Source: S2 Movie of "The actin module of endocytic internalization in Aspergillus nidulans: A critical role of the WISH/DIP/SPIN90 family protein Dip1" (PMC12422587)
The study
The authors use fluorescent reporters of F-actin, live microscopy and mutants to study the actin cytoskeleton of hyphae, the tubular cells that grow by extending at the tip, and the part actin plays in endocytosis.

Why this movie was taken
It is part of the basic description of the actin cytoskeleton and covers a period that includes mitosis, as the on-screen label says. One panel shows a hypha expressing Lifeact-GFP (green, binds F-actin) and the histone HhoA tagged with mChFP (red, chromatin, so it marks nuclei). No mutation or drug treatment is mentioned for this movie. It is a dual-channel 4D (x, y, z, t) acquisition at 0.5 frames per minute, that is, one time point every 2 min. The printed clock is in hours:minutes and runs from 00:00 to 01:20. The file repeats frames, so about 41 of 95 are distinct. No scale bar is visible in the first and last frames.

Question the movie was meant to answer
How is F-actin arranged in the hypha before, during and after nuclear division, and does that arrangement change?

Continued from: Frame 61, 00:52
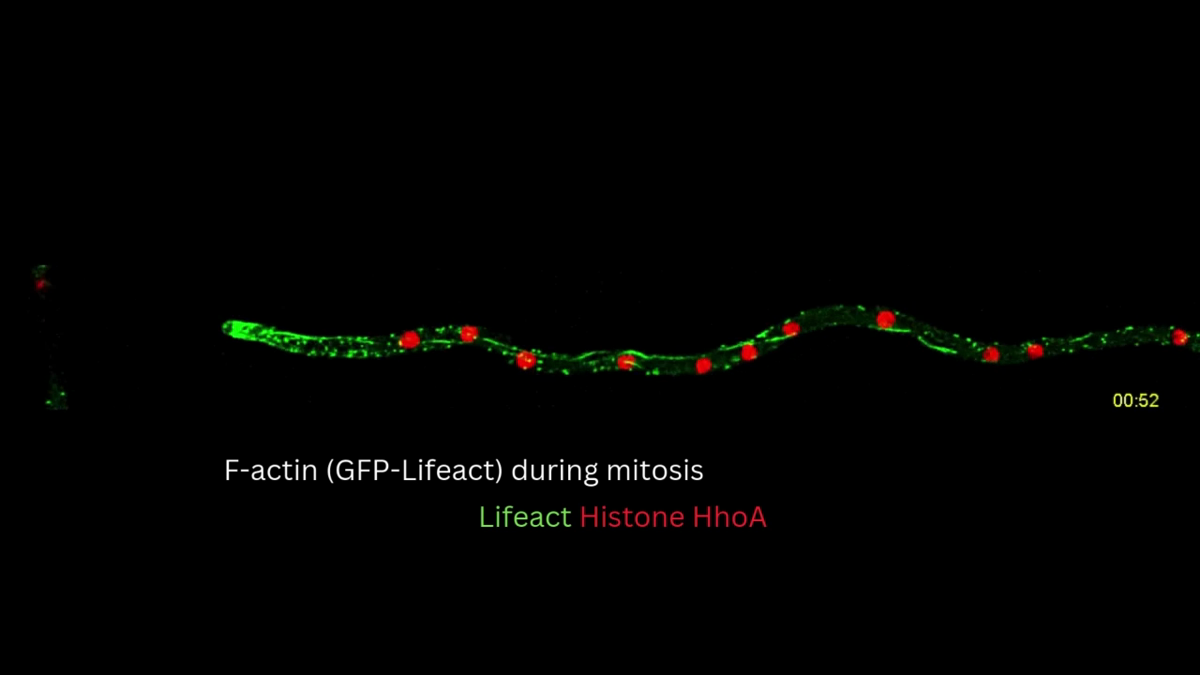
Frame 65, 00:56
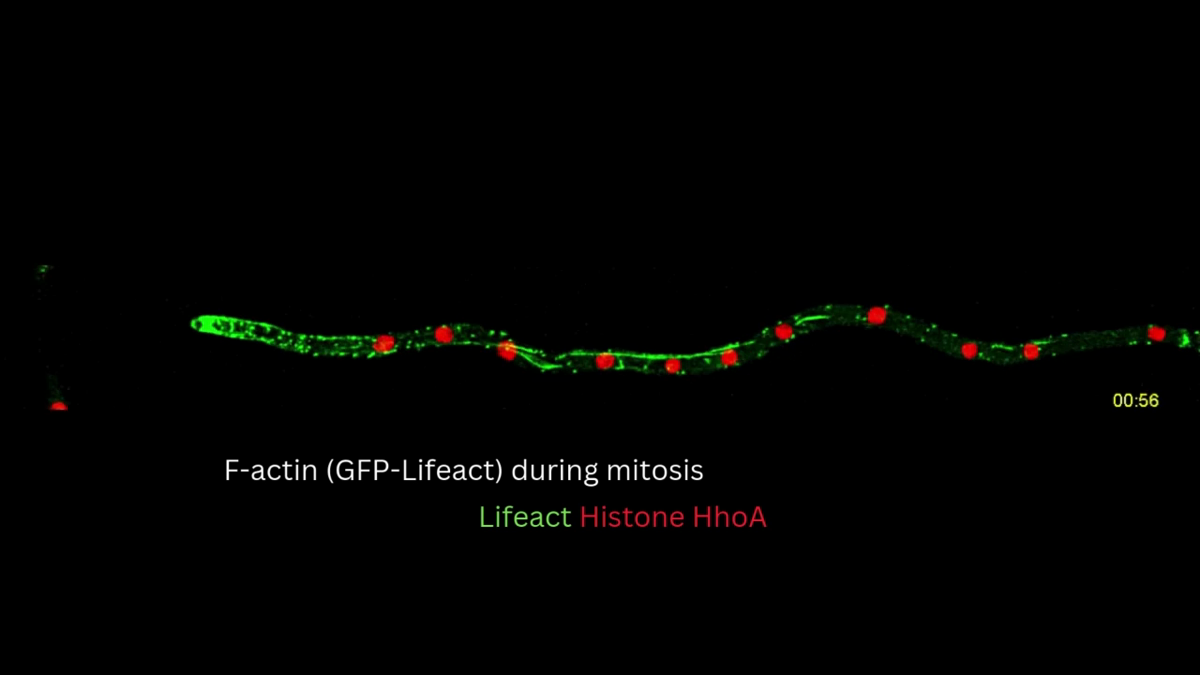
The hypha is still in post-mitotic growth, adding a little over one hyphal width in 4 min, and its cables are now gathered into one long bundle that extends rearward. The strands that arched past the fourth nucleus become a straight bundle from behind the third to about the fifth by 00:54. By 00:56 Lifeact marks it from ahead of the fourth to beyond the sixth, with converging strands behind the third. Its rear end has moved back about two hyphal widths in 2 min, so it is probably travelling away from the tip while being fed from the front. A short oblique bundle between the sixth and seventh nuclei at 00:54 is replaced at 00:56 by one just behind the seventh, a similar rearward step.

At the apex, a thin Lifeact rim stands ahead of a dim gap and compact collar at 00:54, then the collar lengthens again along the flanks.

The fifth nucleus nearly keeps pace with the tip, while the seventh, eighth and tenth barely move, as individual positioning predicts. HhoA shows no pairs. A dense Lifeact clump appears behind the eleventh nucleus at 00:56, possibly a patch cluster or an early septal assembly; later time points must decide.

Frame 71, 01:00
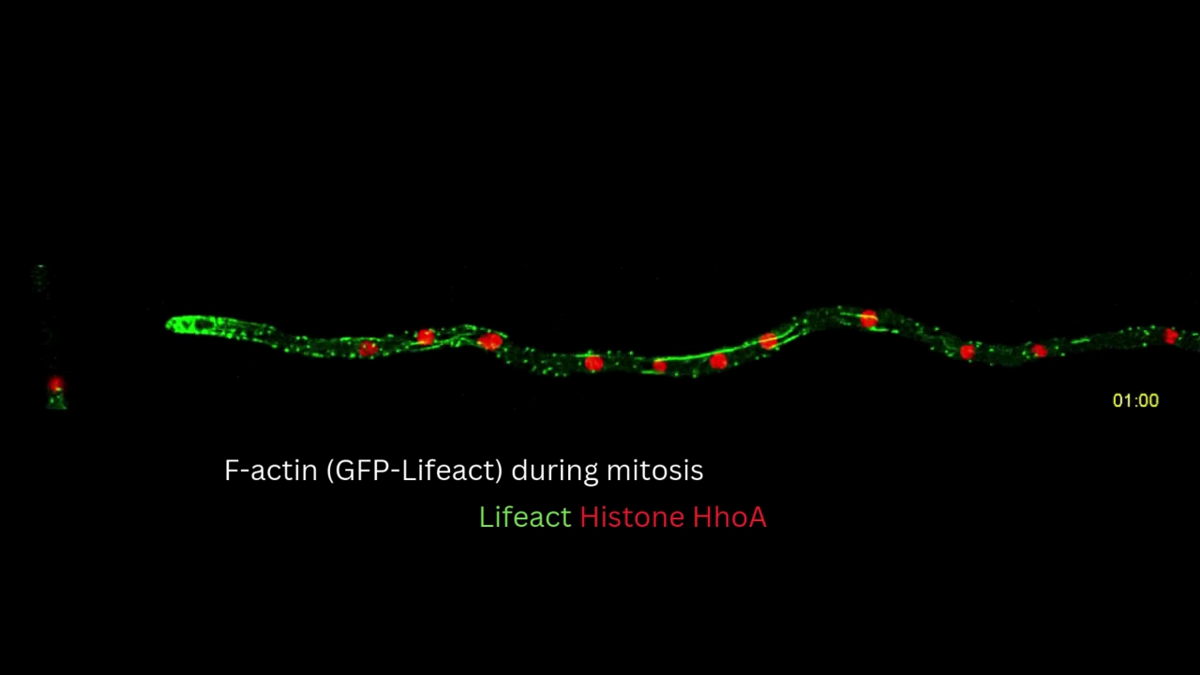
The hypha is still in post-mitotic growth, adding a little over one hyphal width in 4 min, while its main actin bundle shifts farther back. The strands converging behind the third nucleus are gone by 00:58 as the bundle splays at its rear. By 01:00 Lifeact marks it from the fifth nucleus to beyond the seventh. Both its ends have moved away from the tip, so the bundle is probably travelling rearward, although loss at the front and addition at the rear would look the same. New cables line the second and third nuclei.

The dense clump behind the eleventh nucleus has vanished by 00:58, so it was not a stable septal assembly.

At the apex, dense actin fills most of the former gap by 00:58, then opens around dim pockets by 01:00 as the flank trails thin into puncta.

The first eight nuclei move tipward while the tenth and eleventh move rearward, so opposing, probably microtubule-based forces spread the nuclei. HhoA looks uneven in the first and eleventh nuclei at 01:00; without pairs, this could be focus or early condensation.

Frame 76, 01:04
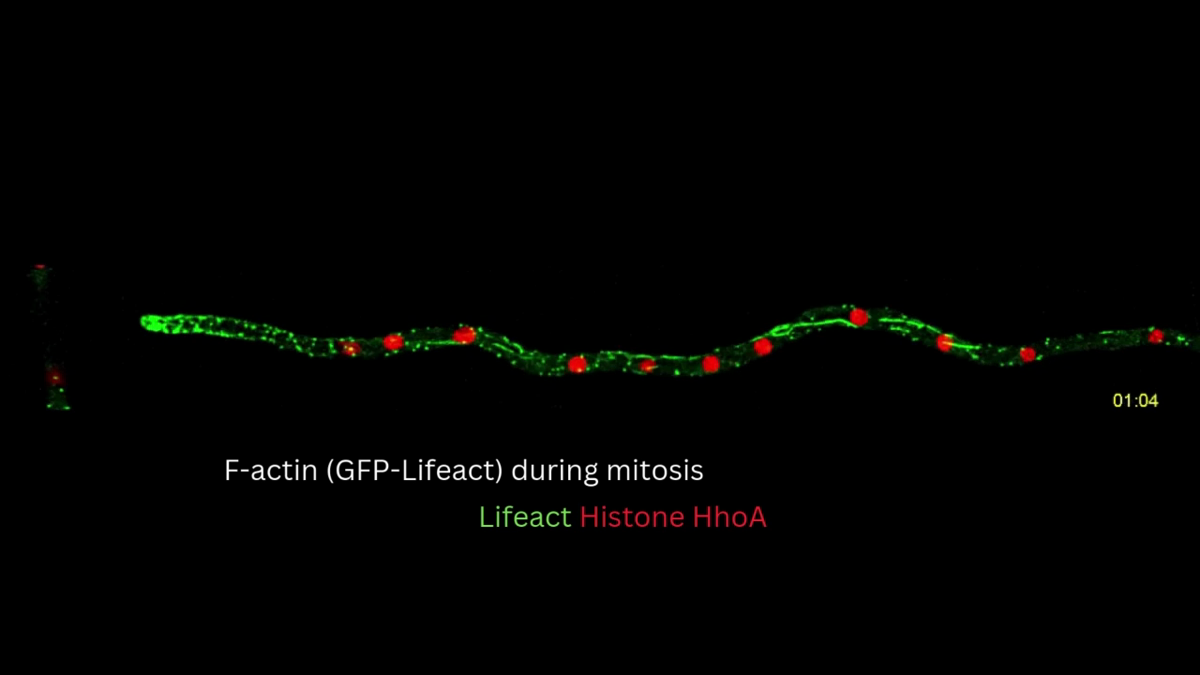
The hypha is still in post-mitotic growth, adding a little over one hyphal width in 4 min while its strongest bundles keep moving rearward. The bundle along the fifth to seventh nuclei lies mainly ahead of and along the seventh by 01:02, with short cables on both sides of the eighth. By 01:04 Lifeact marks long bundles from behind the seventh to the eighth, and from there past the ninth. Each group has shifted back by roughly two hyphal widths in 2 min, as in earlier intervals, which favours rearward travel over independent assembly at each site. A separate bundle between the third and fourth at 01:02 breaks into shorter streaks, so bundles also remodel as they go. No ring forms.

Dense tip actin contracts into a compact mass near the apex, leaving puncta along the flanks, probably patches shed as the collar advances.

All eleven nuclei now move tipward, so the rearward drift of the last two was temporary; the second outpaces the tip and closes on the first. The eleventh looks compact again, while the first stays ragged without splitting. Since the earlier division separated chromatin within about 2 min of looking ragged, focus or overlapping actin now seems likelier than mitosis.

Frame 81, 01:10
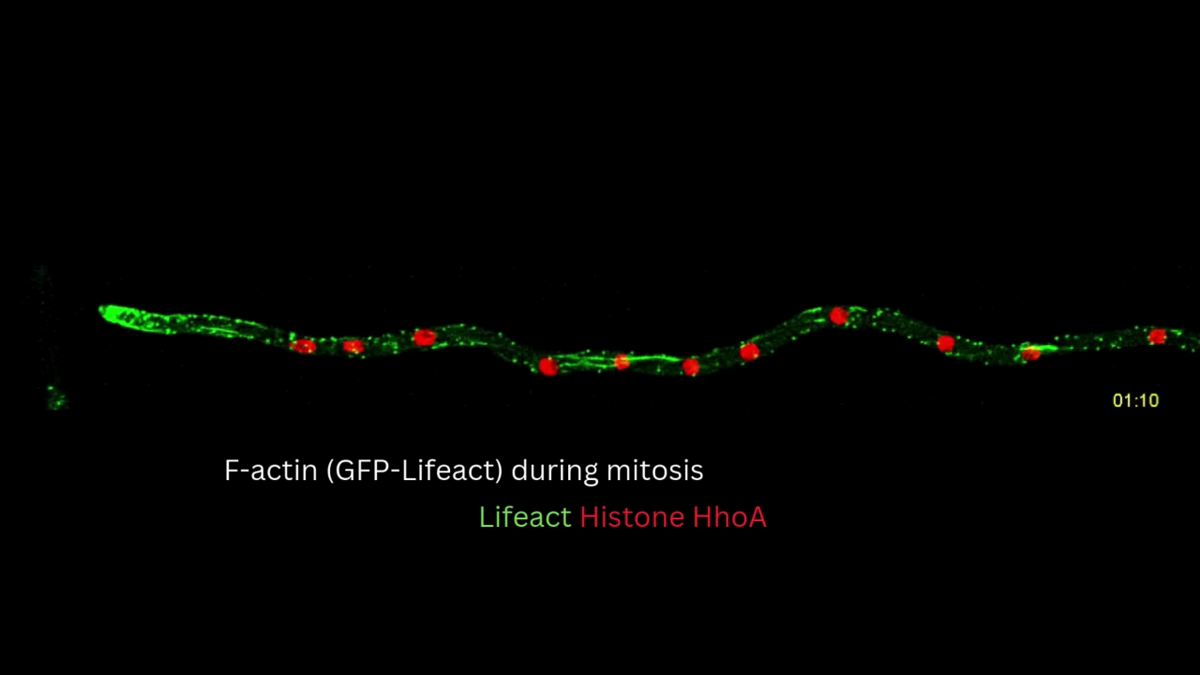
The hypha is still in post-mitotic growth, its tip adding almost two hyphal widths in 6 min, while actin bundles occupy two regions. Strands near the fourth nucleus at 01:06 are followed by thicker parallel bundles that run from the fourth to the sixth by 01:10. Farther back, the strongest Lifeact lies beside the eighth nucleus at 01:06, the ninth at 01:08 and the tenth at 01:10, a rearward sequence somewhat faster than before. A travelling bundle fits, but steps this large make it uncertain that the same one is seen each time. No ring forms.

The collar sits compactly behind a dim gap and thin apical rim at 01:06, becomes a dense block by 01:08, then extends along the flanks as a small apical spot reappears.

Movement fades rearward: the first nucleus slightly outpaces the tip, while the ninth to eleventh make almost no net progress. These rear nuclei stay put as the bundle passes them, so the nuclei are not being carried with it. The first two nuclei elongate along the hypha at 01:08, probably under microtubule-based pulling. HhoA shows no pairs, so the first nucleus's earlier raggedness did not lead to division.

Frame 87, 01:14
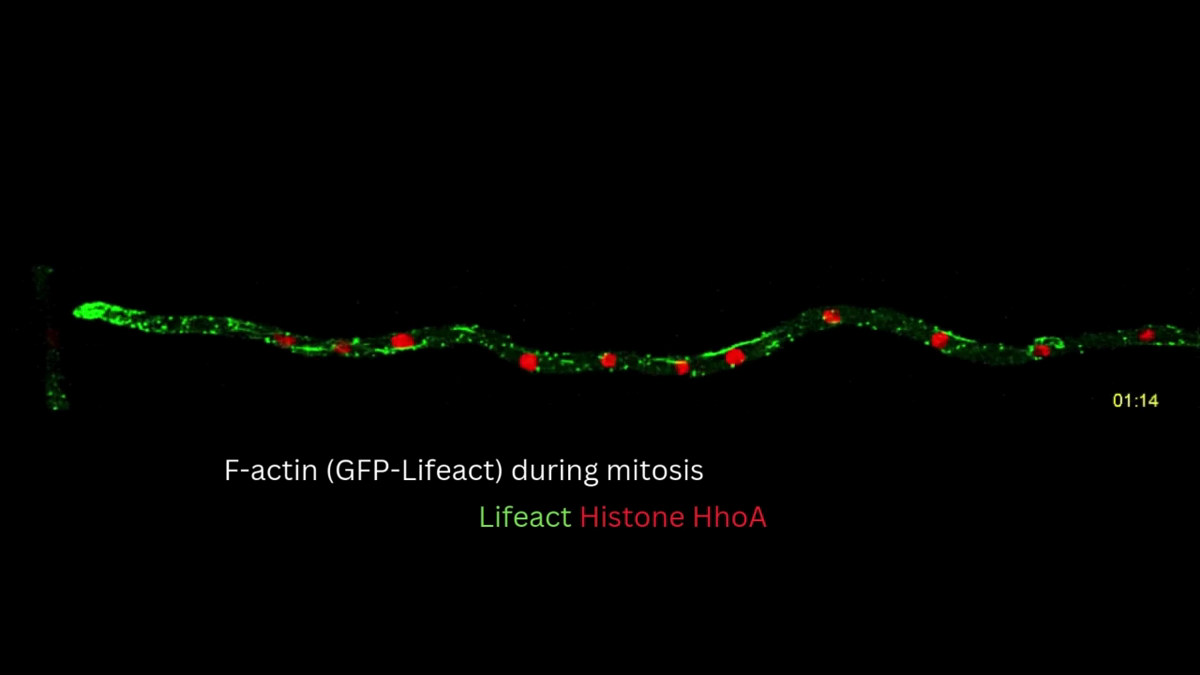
The hypha is still in post-mitotic growth, adding a little over one hyphal width in 4 min, while its thickest bundles move on. The parallel bundles from the fourth to sixth nuclei lie between the fifth and seventh at 01:12, and by 01:14 only short pieces remain there while a strong bundle runs beside and behind the seventh. The array has therefore probably shifted rearward and thinned rather than simply fragmenting in place. A separate bundle reaching the eighth nucleus at 01:12 is no longer there at 01:14. Beside the tenth nucleus, Lifeact curls into a small loop at 01:14; this could be a folded bundle, since travelling bundles in the study's faster movies also curl at their ends, or an early septal tangle, but it does not cross the hypha as a ring.

At the apex, a dim dome ahead of dense actin at 01:12 fills in by 01:14.

The third nucleus nearly keeps pace with the tip, whereas the tenth slips rearward as the eleventh advances, so positioning remains individual. HhoA is faint and uneven in the first two nuclei, without pairs: probably focus, though early condensation is possible.

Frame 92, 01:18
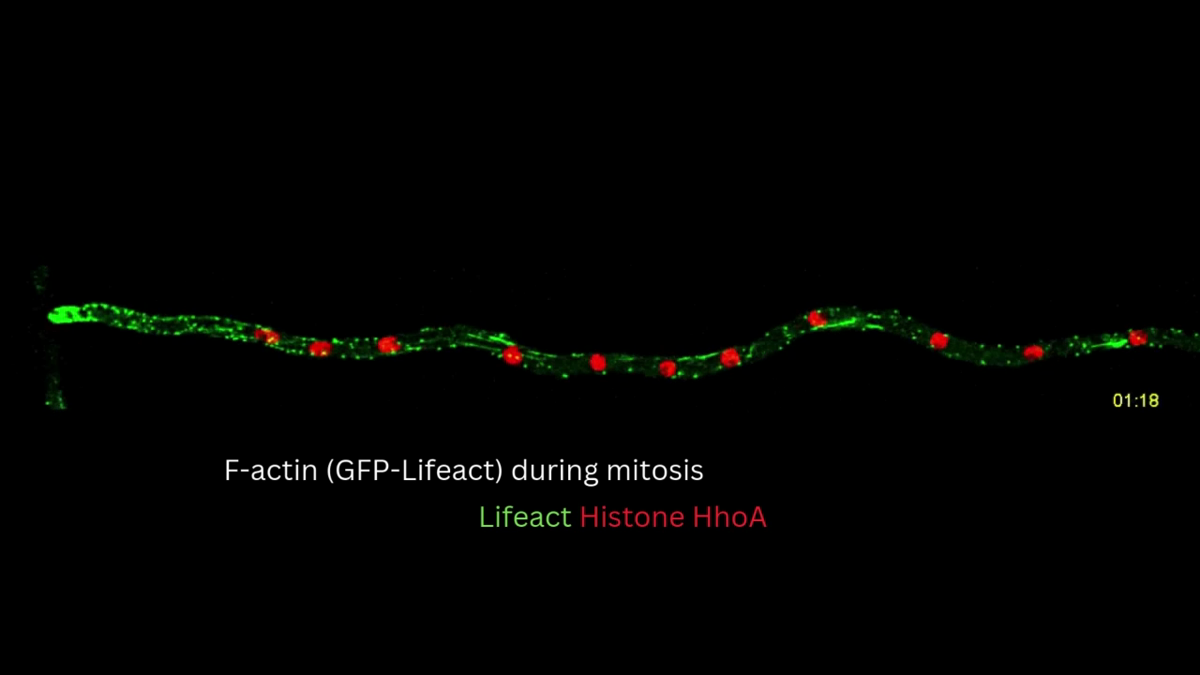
The hypha is still in post-mitotic growth, adding a little over one hyphal width in 4 min. Its tip reaches the line of a dim neighbouring hypha without slowing, probably passing above or below it. Apical Lifeact splits into two flank masses behind a thin rim at 01:16, then merges into a dense cap by 01:18 as the trails behind break into discrete puncta, again probably uneven patch and filament turnover.

The bundle beside the seventh nucleus at 01:14 reaches past the eighth by 01:16 and lies along and behind the eighth at 01:18, again stepping away from the tip. The loop beside the tenth nucleus gives way to a forked cable ahead of it at 01:16; that is gone by 01:18, when a dense bundle lies between the tenth and eleventh, possibly the same structure moved rearward. Neither loop nor fork was a stable septal assembly. A long bundle from behind the third nucleus toward the fourth at 01:16 is thinner and farther back by 01:18.

The second nucleus nearly keeps pace with the tip while the ninth makes no net progress. HhoA marks the second as compact again, favouring focus over condensation; the first stays uneven, but no nucleus forms a pair.

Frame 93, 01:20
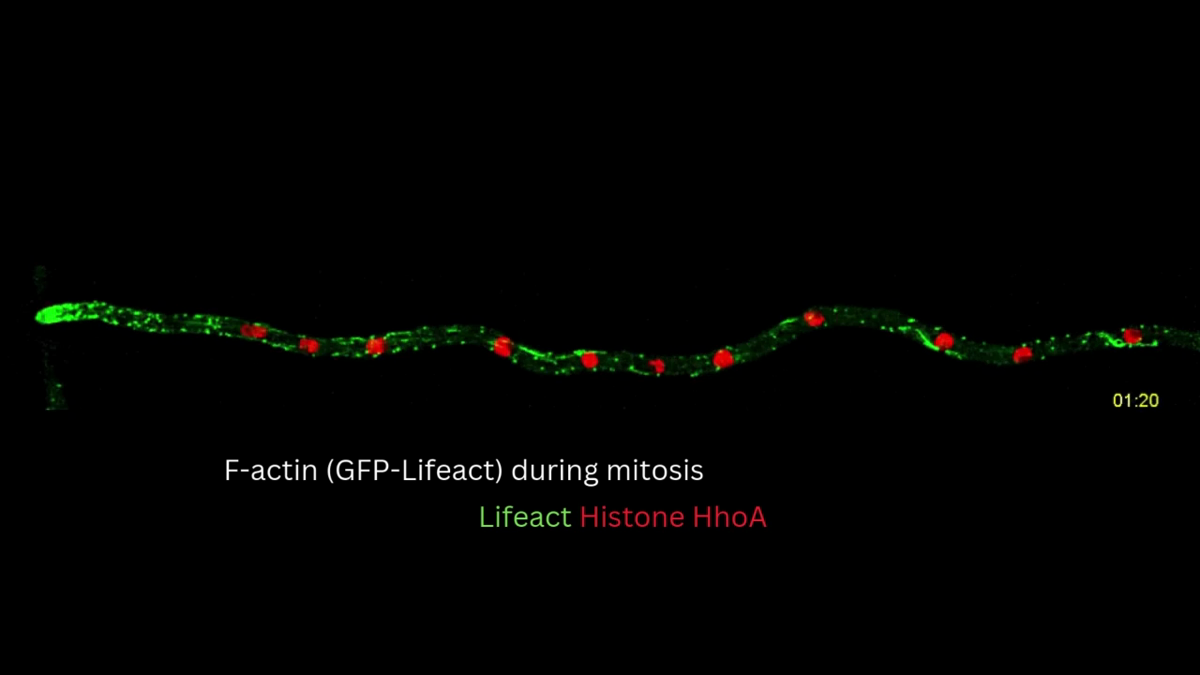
The hypha ends the movie still growing, adding about half a hyphal width in 2 min with dense Lifeact filling its apex, while actin bundles again shift between nuclei. The bundle along and behind the eighth nucleus disappears as a short oblique one appears just ahead of the ninth, and the one ahead of the eleventh becomes a curved strand reaching beside it. Both changes are in the rearward direction seen before, so travel fits, but the first step is long and new assembly cannot be excluded. No ring crosses the hypha.

The first six nuclei nearly keep pace with the tip, while the ninth slips rearward toward the advancing tenth, as individual positioning predicts.

HhoA looks small and ragged in the sixth nucleus and uneven in the first, second and tenth. About an hour after the last division, this could be early condensation, but focus remains possible and the movie ends too soon to decide. Across the one confirmed mitosis, tip actin and patches persisted, long bundles kept moving rearward, and no distinct mitotic array formed.

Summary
This multinucleate hypha extends only at its tip. From other work, actin cables guide secretory vesicles there and subapical patches drive endocytic recycling. Lifeact shows three populations: dense apical and collar actin that travels with the tip, cortical puncta along the flanks, and long bundles among the nuclei. The tip advanced about 25 hyphal widths in 80 min without a visible pause, at an unchanged pace through mitosis and slightly slower at the end.

HhoA marked compact single nuclei until 00:14. Chromatin looked ragged at 00:16, and dense daughter pairs had appeared by 00:18, so the visible nuclei divided almost together. Daughters were rounder and larger by 00:22 to 00:26, then spread at individual speeds, probably through microtubule-based forces.

The bundles were not random flickers. Over the movie their pattern shifted away from the tip by about one hyphal width per minute, opposite to the nuclei, in repeated waves (00:12 to 00:18, 00:40 to 00:50, 00:56 to 01:06). This matches the rearward actin "worms" in faster Lifeact movies of the same study. No ring crossed the hypha in view and no second division was seen. Raggedness in some nuclei at 01:20 remains unexplained.

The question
Largely answered at this sampling. Before division F-actin formed polarized tip and collar actin, scattered patches and rearward-moving bundles. All were still present in probable mitosis at 00:16 and once daughters had separated at 00:18, and a bundle sequence passed the fourth nucleus during this interval. The movie shows no wholesale dismantling or depolarization of actin and no lasting mitotic array. This agrees with tropomyosin-marked cables at the tip, which stay dynamic in mitosis (PMC4860496).

Bundle content varied about fourfold, but its minimum was at 00:36, not during division, and the bundles of 00:22 to 00:26 resemble later ones without mitosis. One division, sampled at only one or two time points, cannot exclude a brief or modest change. Septation may have occurred out of view: in *A. nidulans* it follows mitosis asymmetrically and leaves a large multinucleate tip cell (PMC3281053).

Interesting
1. Actin bundles drift rearward in waves while nuclei move tipward. I am confident of the overall direction, less of any single bundle, because 2-min gaps allow mismatches and addition at one end could mimic travel. In the study's tropomyosin-GFP movie the label concentrates at the tip, and its title says worms lack tropomyosin, so these bundles may not be ordinary secretory tracks. Image every few seconds, photobleach a mark on a bundle, and test myosin and microtubule loss.

2. Apical actin alternates between filling the tip and forming a collar behind a dim apex (00:28, 00:44, 00:54, 01:06, 01:12). This could reflect pulses of secretion and retrieval. I am confident that it fluctuates but not that it is rhythmic, since 2-min sampling could alias faster pulses. Image every few seconds with a vesicle marker and measure tip speed.

3. The gap between the tip and the first nucleus grows from about seven hyphal widths to eight before division, drops to six as the leading daughter runs forward, then grows to about nine by 01:20. Division may reset a lag of nuclear migration behind growth. The trend is clear, but it covers one reset and its cause is unknown. Track nuclei through several cycles with labelled microtubules and conditional dynein mutants.

